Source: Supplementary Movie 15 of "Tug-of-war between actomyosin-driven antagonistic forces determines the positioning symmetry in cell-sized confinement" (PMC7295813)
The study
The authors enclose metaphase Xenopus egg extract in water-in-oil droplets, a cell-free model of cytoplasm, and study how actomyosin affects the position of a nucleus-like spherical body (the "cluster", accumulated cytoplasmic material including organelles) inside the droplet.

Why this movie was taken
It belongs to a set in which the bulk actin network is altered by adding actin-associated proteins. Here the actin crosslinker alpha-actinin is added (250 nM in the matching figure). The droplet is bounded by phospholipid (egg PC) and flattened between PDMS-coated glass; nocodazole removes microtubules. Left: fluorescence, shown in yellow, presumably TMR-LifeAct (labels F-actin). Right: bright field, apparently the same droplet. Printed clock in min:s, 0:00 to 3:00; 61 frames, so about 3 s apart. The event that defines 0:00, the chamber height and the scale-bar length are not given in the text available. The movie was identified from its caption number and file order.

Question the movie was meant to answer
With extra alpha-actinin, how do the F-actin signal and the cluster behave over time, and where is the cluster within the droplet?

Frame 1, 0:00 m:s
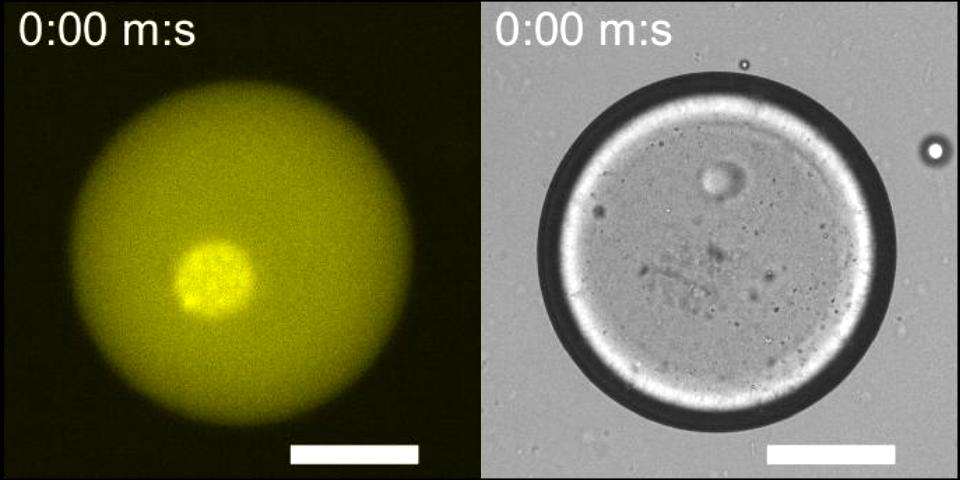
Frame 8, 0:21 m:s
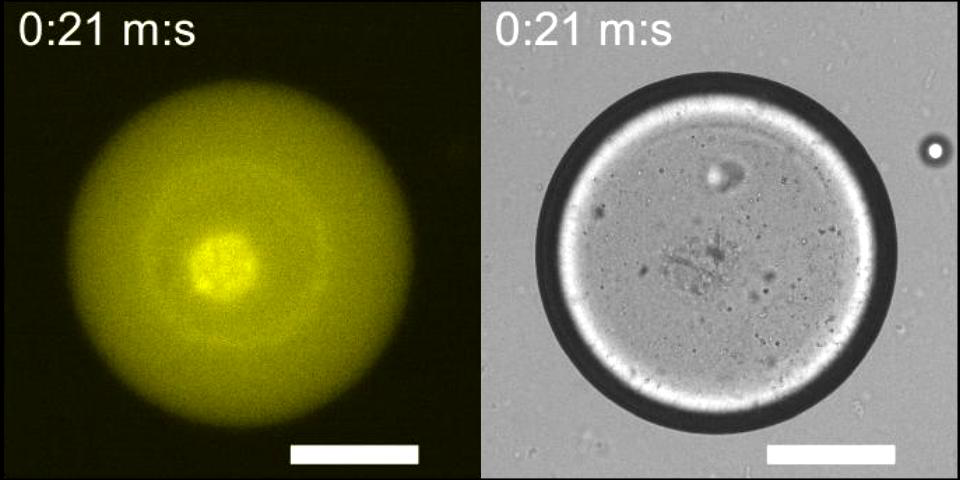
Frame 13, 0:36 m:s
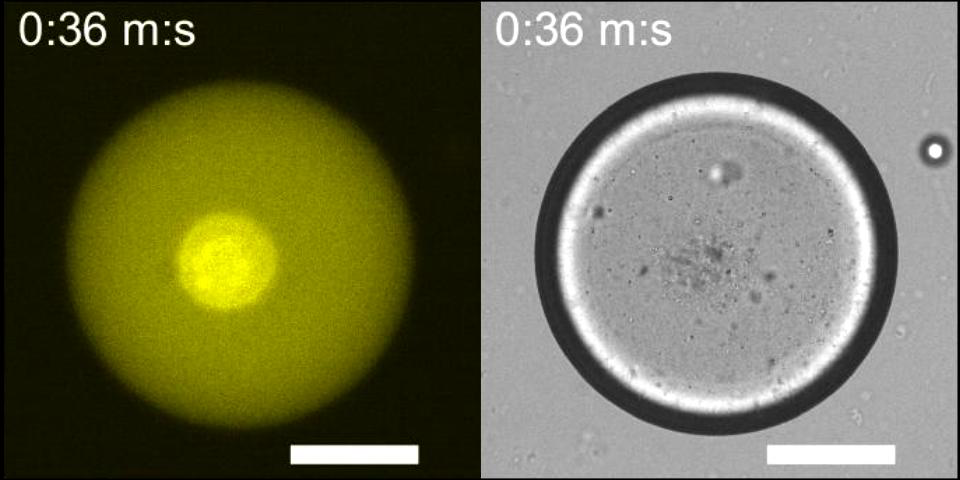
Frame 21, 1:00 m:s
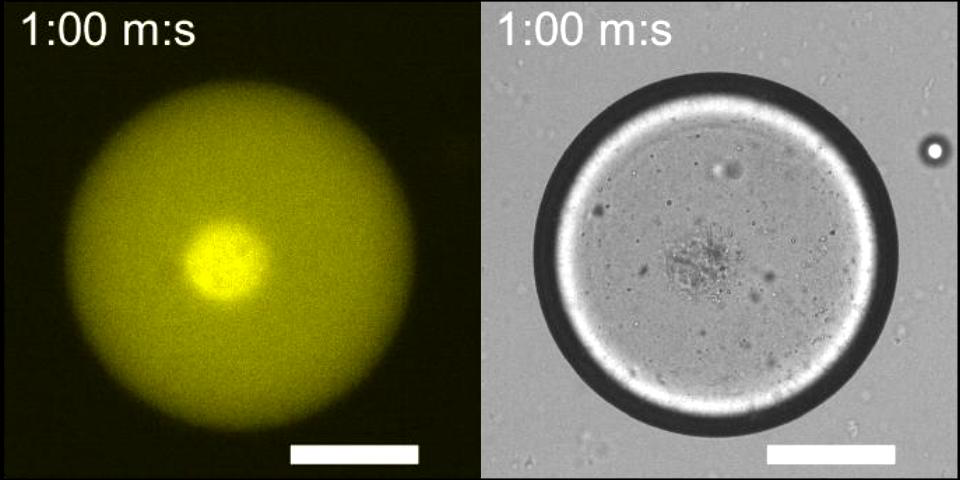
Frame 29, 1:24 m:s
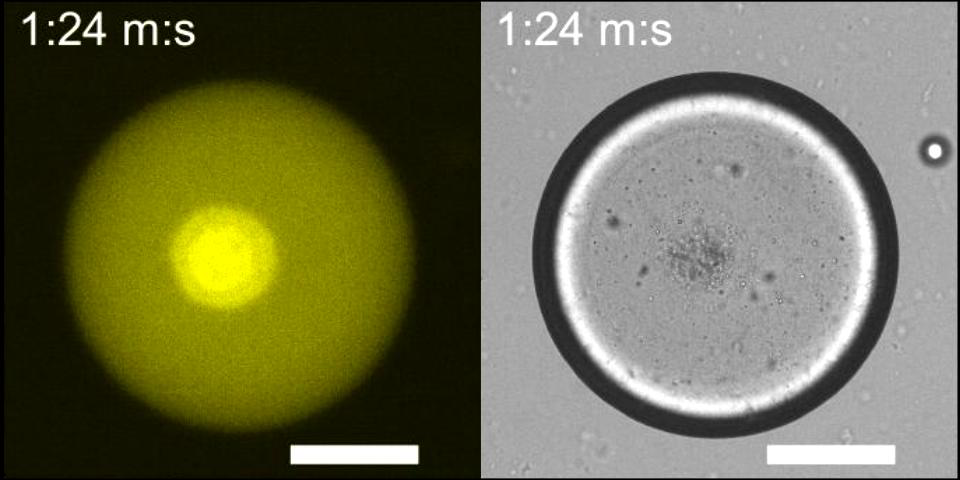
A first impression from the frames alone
The cluster centres by early steps with partial recoil, before the visible actin shell nears it. In each cycle the core moves inward while the LifeAct ring is still faint or far away (about 0:09-0:21, 0:57-1:09, 1:45-1:57, 2:33-2:45). After waves two to four it slips back slightly as the shell closes. The visible ring is therefore probably not what pushes the core. Candidates are tension in a dim network that already spans the cytoplasm, cytosol flow starting at the periphery, or elastic recoil once the shell joins the core. The background does not explain a forward step followed by recoil. The timing is seen; the mechanism is inference.

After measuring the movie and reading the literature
Nucleus-like cluster moves before actin ring arrives
In one droplet of frog-egg cytoplasm, a nucleus-like clump made most of each of four steps toward the centre while the visible contracting actin ring was still about 20-60 micrometres from the clump's bright body, though in another droplet, where the clump swings back and forth, most of each step came only after the ring reached it.

The test that would decide the mechanism, severing or inhibiting actomyosin on one side, cannot be run here, and one movie speaks against a general claim. In oscillating Movie 12, the near-side ring reaches the cluster edge region (r about 100-110, edge 90-95 px) before half of the inward travel is done, in 5 of 5 cycles. Contact or near-contact pushing remains a fair account of that droplet.

In the alpha-actinin movie the timing differs. Four waves cross the droplet and the off-centre cluster steps inward at each. I tracked its internal texture in LifeAct and bright field, relative to the droplet outline, with an outside bead as a stage check. The steps are 19, 6, 7 and 11 px (about 5-15 um) against jitter of about 0.5 px or less. In 4 of 4 waves half the step is complete with the ring at 118-130 px and 90% at 90-98 px, while the half-maximum cluster edge is at 48-68 px. A fainter halo reaches 75-99 px, so by the end of the step the ring is at the halo; dim contact then is not excluded.

The recoil is weaker than first described. By radial distance wave two loses 81%, but most of that is sideways; along the step axis the returns are 10, 19, 40 and 14%, or 1-3 px.

The early step does not need added alpha-actinin. Tracking bright field against wave passage, most of the step precedes the ring at the bright edge in 2 of 2 resolvable steps of control Movie 1 and 2 of 2 of gelsolin Movie 16; the third step in each is under 2 px. These are only 2-7 px steps of clusters already near the centre. Outward motion in Movie 1 lasts the whole interval between waves and undoes the step (97-144%), so it is drift rather than a brief recoil; in Movie 16 it is 8%, 39% and none. Movies 17 and 10 cannot be tested.

A likely reason is that the ring is the rim of a contraction reaching through dim network or fluid. Granule texture changes before the ring passes, and one granule ran inward ahead of it; others creep outward until swept, and no uniform inward flow could be shown. Mechanism is inference.

The paper reports centring as waves approach (Supplementary Fig. 11), oscillation and a push model (Fig. 4). Centring at a distance is known from PMC7173961. What is left is a timing detail in three large droplets.

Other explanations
1. Contact push by the ring, as the paper says. For: all steps are wave-locked; in Movie 12 the ring passes r=110-100 at about 120-124 s with the edge at 94 px, while the half-step is only at 140 s, and the other four cycles are similar. Against: main movie 4 of 4, Movie 1 2 of 2 and Movie 16 2 of 2 resolvable steps. A dim leading part of the shell touching the halo would rescue it. 25%.
2. Release from outward tethers when the network leaves the boundary. For: outward drift between waves in Movies 1 and 12, and the paper's bridge cutting (Fig. 4c). Against: no bridge visible here; core nearly static before waves 3 and 4. 20%.
3. Darcy-type cytosol/pressure centring (PMC7173961). Compatible; flow not measured; included in the best explanation.
4. Artefact (drift, focus, shell fused into threshold, channel delay). Two channels agree, bead fixed, texture tracked. For the steps under 5%. For the 1-3 px recoil perhaps 25%, since LifeAct and bright field differ by 3-4 px in distance from centre.
5. Recoil: far-side wave, re-formed bridges (paper), or elasticity; not separable. In Movie 12 inner turns (164, 252, 348, 440, 540 s) coincide with far-side signal at r=100-40, but at small r that signal may include the moving cluster itself, so this is weak.

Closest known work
Nearest outside the source: PMC7173961 (Ierushalmi et al. 2020; passages opened). Aggregate in Xenopus extract droplets is centred without boundary contact by a contracting bulk network through Darcy friction. Same: centring at a distance. Differs: persistent contraction, recentring over minutes after magnetic displacement, no periodic steps.
PMC7295813 (source; passages and figures opened): same system, wave-linked centring and oscillation; no ring-cluster distance.
PMC13639344 (2026 review; passages opened): waves 'transport cytoplasmic materials toward the center', incorporate bulk filaments, and on the near side are absorbed by an off-centre cluster; no within-cycle timing in the passages read.
PMC5783953 (abstract from search only): travelling contractile fronts in theory; no cluster.
Left as new: only the timing, most of the step before the bright ring reaches the bright body, in 8 of 8 resolvable steps in 3 large droplets and 0 of 5 in the oscillating droplet.

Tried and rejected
Whole-ring circle fits locked onto the droplet edge or cluster halo (weak rings); replaced by temporal peaks at fixed radii. The sector ridge search in a check failed (NaN); only its quiet SDs are used. Threshold centroids jump when the shell fuses, so they are not used for main-movie timing. Tile PIV and granule linking are unreliable during waves at 3 s spacing. The uniform-contraction fit recovered a synthetic k=0.07/s but gave low correlations on real data during waves. My earlier statements that Movie 12 repeats the finding, and that slippage after wave 2 was an 80% recoil, were withdrawn after a check. Dependence on alpha-actinin is not supported: early steps occur without added alpha-actinin in Movies 1 and 16.

